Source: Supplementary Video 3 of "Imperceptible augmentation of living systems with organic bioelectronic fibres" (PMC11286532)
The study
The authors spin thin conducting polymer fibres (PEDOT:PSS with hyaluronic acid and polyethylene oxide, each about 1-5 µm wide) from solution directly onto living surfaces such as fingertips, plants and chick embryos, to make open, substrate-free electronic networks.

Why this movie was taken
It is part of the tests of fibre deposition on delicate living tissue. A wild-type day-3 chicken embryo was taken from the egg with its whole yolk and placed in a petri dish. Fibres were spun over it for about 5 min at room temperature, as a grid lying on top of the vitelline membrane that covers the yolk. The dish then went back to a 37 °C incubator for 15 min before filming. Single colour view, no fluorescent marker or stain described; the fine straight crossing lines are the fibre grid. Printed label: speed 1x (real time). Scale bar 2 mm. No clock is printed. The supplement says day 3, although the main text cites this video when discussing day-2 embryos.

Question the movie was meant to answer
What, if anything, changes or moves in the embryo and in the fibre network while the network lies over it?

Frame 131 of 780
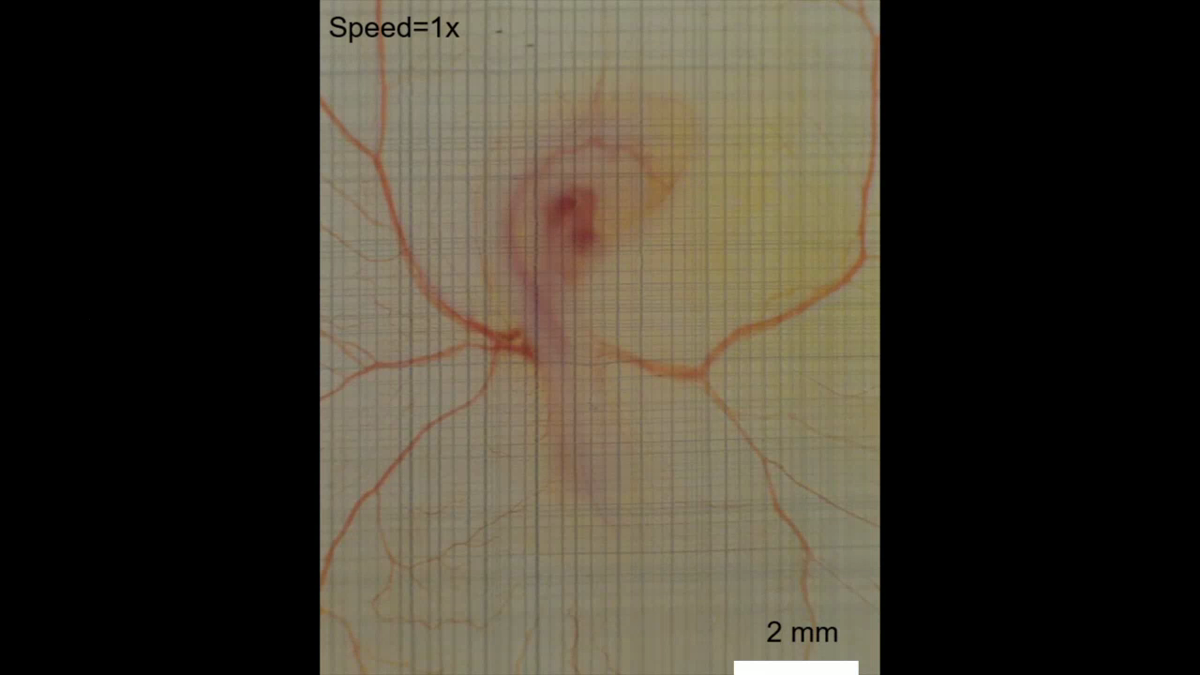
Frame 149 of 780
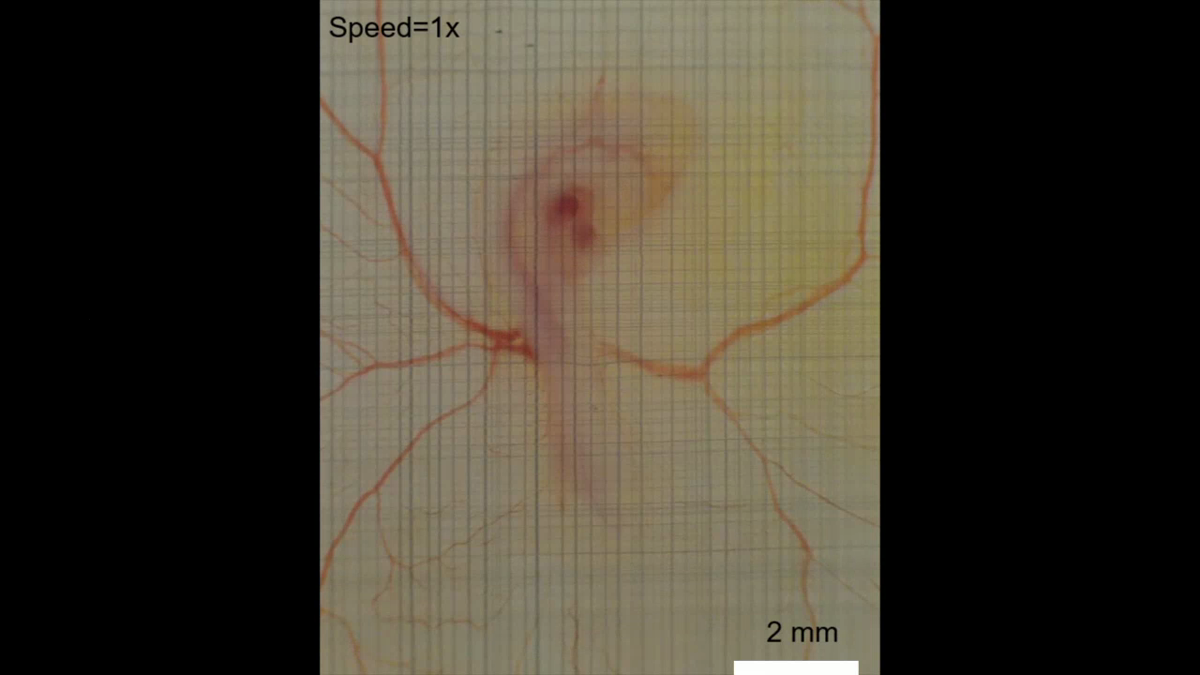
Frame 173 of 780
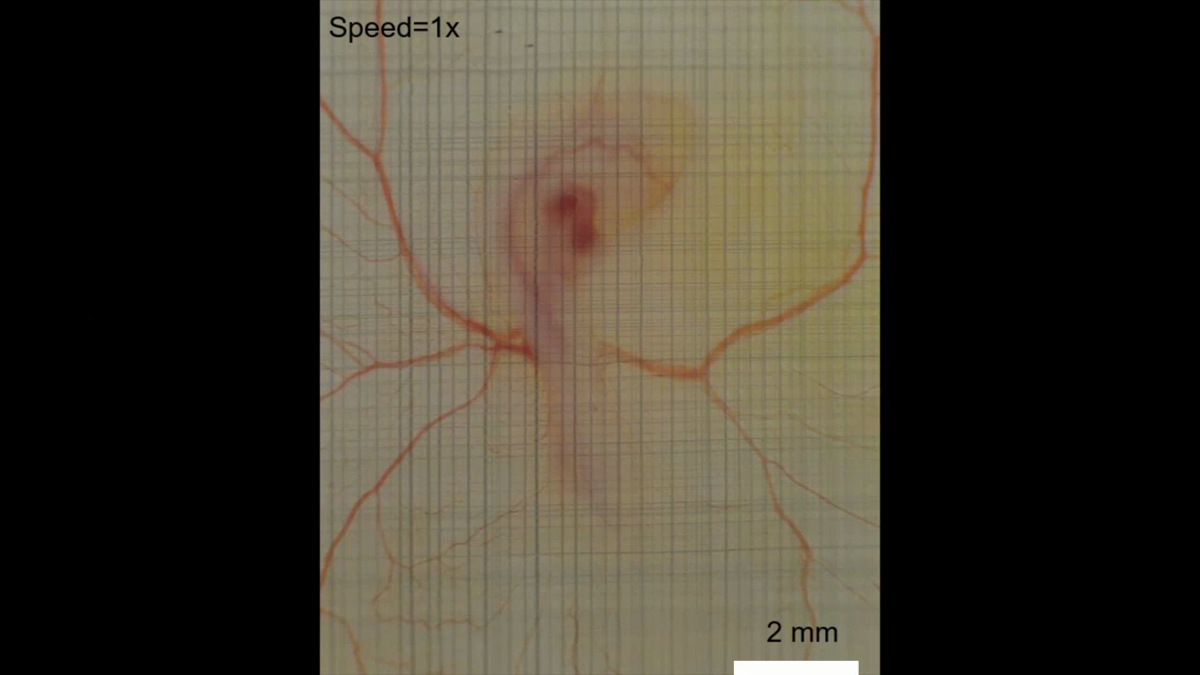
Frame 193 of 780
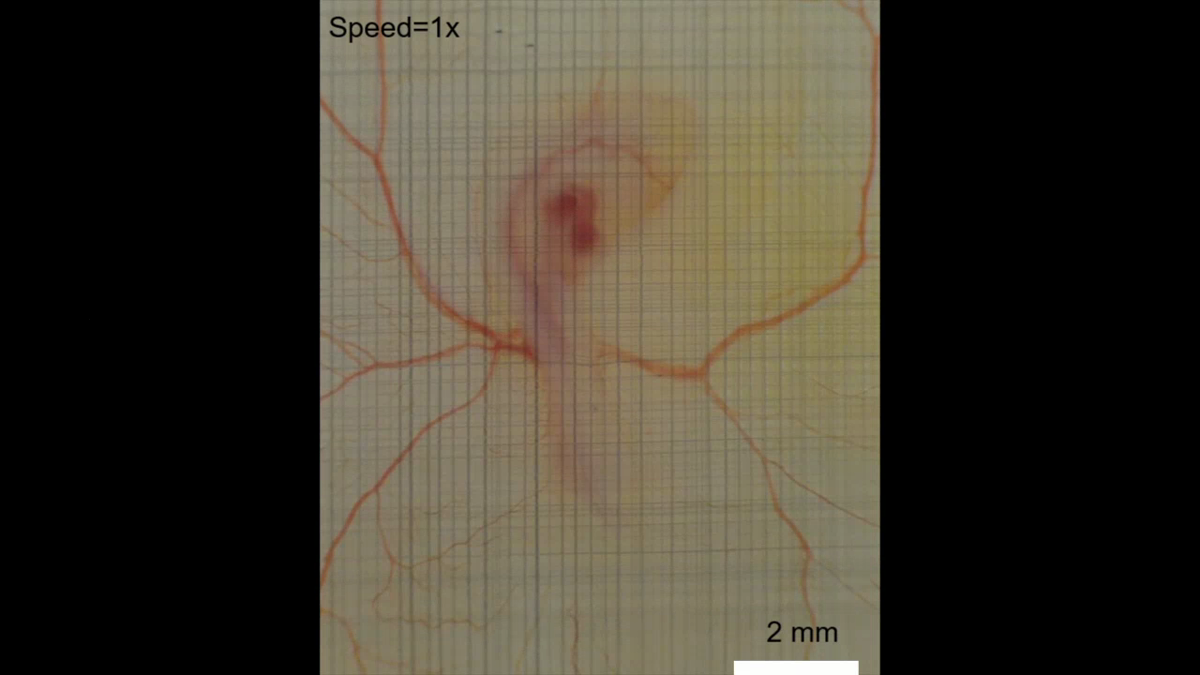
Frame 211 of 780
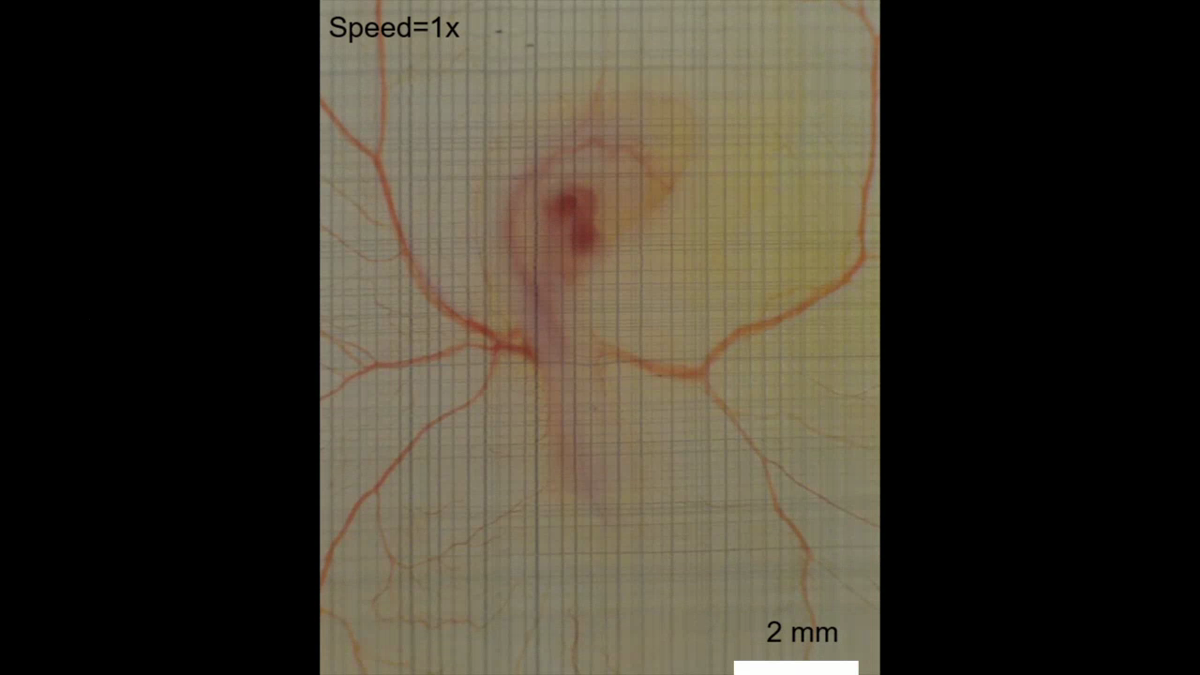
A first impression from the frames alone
Only the pause between beats seems greatly stretched: a fast atrium-to-ventricle sequence sits inside a very slow cycle. Seen: one cycle lasts about 122 frames. The upper lobe pales only about 3-5 frames before the lower lobe empties, emptying takes about 10-15 frames and refilling about 15-25, and the chambers then stay full for most of the cycle (frames 183-241, 299-356, 433-491, 548-606, 663-721). These proportions do not depend on frame rate. Known: in a warm embryo of this age the contraction takes up a much larger share of the cycle, and cooling slows pacemaker firing, conduction and contraction together. At an assumed 30 frames per second the rate is about 15 per minute, roughly tenfold slow, while lag (about 0.1-0.17 s) and emptying (about 0.3-0.5 s) do not look slowed nearly as much. Inference: simple uniform cooling, the explanation favoured in the notes, may not be enough. A tenfold fall would need a large temperature drop at ordinary temperature sensitivities, yet the dish had just spent 15 min at 37 °C. A selective effect on the pacemaker (oxygen, pH, ions, drying, handling or the fibres), or a slower backup pacemaker taking over, deserves a test. A nervous reflex is unlikely because functional cardiac innervation comes later.

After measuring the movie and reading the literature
Slow embryo heart rests most of each beat
In one day-3 chick embryo lying under a fibre grid, all six filmed heartbeats were a short wave followed by a long rest, at about 15 beats a minute if the film runs at 30 frames per second; why it was so slow was not tested.

What could not be tested comes first: there is no embryo temperature, no warm or fibre-free heartbeat movie, and no readable capture rate for this file. The cause of the slow rhythm is therefore inference.

What is seen, in one embryo and six of six beats, is a compact wave followed by a long rest. I used the red/green ratio in fixed regions, which reduces the effect of the exposure jump near frame 325. Beats come every 119-126 frames, mean 122. The atrium half-pales a median six frames before the ventricle half-empties, in six of six beats. Emptying takes 8-11 frames; the contraction at half depth lasts 17 frames, 14% of the cycle, and from 10% to 10%, with its slow refilling tail, 24-36% in the five complete beats. The chambers are full and still for about 60-70%. The observation is confirmed, with a slightly longer lag than reported.

The time base is likely but not certain. No frames repeat, and Video 7, also labelled 1x, calibrates to 30 frames per second, giving 14.7 beats per minute. Video 4's clock suggests 24, giving 12. Slow motion could rescue the rate but not the fractions.

The interpretation is partly supported. A published warm HH18 heart has a 0.37 s cycle with outflow for about half, about 0.18 s (PMC3402486). Against that, our cycle is eleven times longer and the contraction at half width about three times, so the rest takes most of the extra time, but 'only the pause' is too strong. Two results weaken even this: the comparison mixes outflow flow with chamber colour, and the wider contraction measure is five to eight times longer, nearer to uniform slowing. Cooled zebrafish also slow rate and systolic wall speed almost alike (PMC2291041).

Cooling with a more temperature-sensitive pacemaker is my best guess at 55%, since twenty minutes split between bench and incubator need not rewarm a whole yolk. Oxygen lack, drying, handling or fibres remain open. A ventricular backup pacemaker is unlikely because the atrium leads every beat; a slow site within the inflow is not excluded.

The passages I read, Supplementary Fig. 11 and Fig. 2 report no heart rate, timing or filming temperature; Fig. 1 was not opened. I found no open paper plotting these phases in a cooled day-3 chick, but the search was limited. This is a new case of a known kind. Its practical value is a caution: a beating heart here shows survival, not a normal rate.

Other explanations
1. UNIFORM COOLING, all phases scaled equally: about 15%. Against: contraction fills 14% (half width) or 24-36% (10% to 10%) of the cycle, not the roughly half quoted for warm outflow flow; these fractions do not depend on frame rate. For: the comparison mixes measures, and the wider one is closer to half. Missing test: same colour measurement on a warm embryo.

2. SELECTIVE PACEMAKER DEPRESSION without cooling (oxygen, pH, ions, drying, handling or fibres): about 20%. For: the rest looks stretched most. Against: contraction also seems slower, by 3 to 8 times according to the measure. Fibres cannot be singled out without a fibre-free movie.

3. SLOW-MOTION FOOTAGE mislabelled 1x: about 5%. An 8x slow-down would give about 0.5 s per beat. Against: it cannot change the fractions, and Video 7 at 1x calibrates to 30 fps. Main-file capture rate could not be tested.

4. BACKUP PACEMAKER in the ventricle or canal: about 3%. Against: atrium leads in 6 of 6 beats. A slow site within the inflow or atrium is not excluded.

5. BLOCKED ATRIAL BEATS: about 2%. Against: by eye, no atrial dip as large as those before each emptying appears between beats. No detection test was run and atrial noise is high, so small ones could be missed.

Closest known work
NEAREST: PMC3402486 (opened): HH18 chick at 37.5 °C, about 2.5 Hz, T = 0.37 s, outflow closed about half the cycle; says temperature changes affect cardiovascular function. Same organ and similar age; warm only, outflow tract rather than chamber colour. What is left as new: phase fractions in one day-3 embryo with an unusually slow rhythm, six beats, cause unknown.

PMC2291041 (opened): 3-day zebrafish, 22 vs 28 °C: rate 136 vs 276/min (2.0-fold), systolic wall speed 1.8-fold, diastolic 1.4-fold, amplitude unchanged. Same question; there rate and systolic speed change almost alike, which speaks more for uniform slowing than for my reading.

PMC3936829 (opened): medaka at 15 °C, severe delays between beats in one strain, contraction coefficient unaffected. There slowing was irregular; here regular.

PMC4173643 (opened): avian embryo hearts at 0.5-1.5 Hz described for optical pacing; ours is about 0.25 Hz.

Not opened: PMC9047544, PMC7151090. Chick-specific cooling studies are recalled but did not appear in the searches, so they are leads only.

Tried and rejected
Container metadata for frame rate: the file is not in the sandbox. Mains-flicker aliasing: no usable line; the main peak is the 30-frame compression interval. Cut and refresh spacing in sibling movies: no consistent period. Green-channel principal components: the first is exposure drift, the second the beat, so red/green ratio was used. Single-beat atrial 10% onsets: noisy (one at 606 is clearly false), so half-times and the beat-aligned median were used. Naming the late upper-arch region 'outflow tract': weakened, because it stays dark in the rest phase, whereas a warm outflow tract is closed for about half the cycle; it may be upper ventricle. Side finding: a vitelline vessel junction darkens from about 6 frames before ventricular half-emptying and clears over about 40 frames; venous back-flow and tissue movement were not separated.

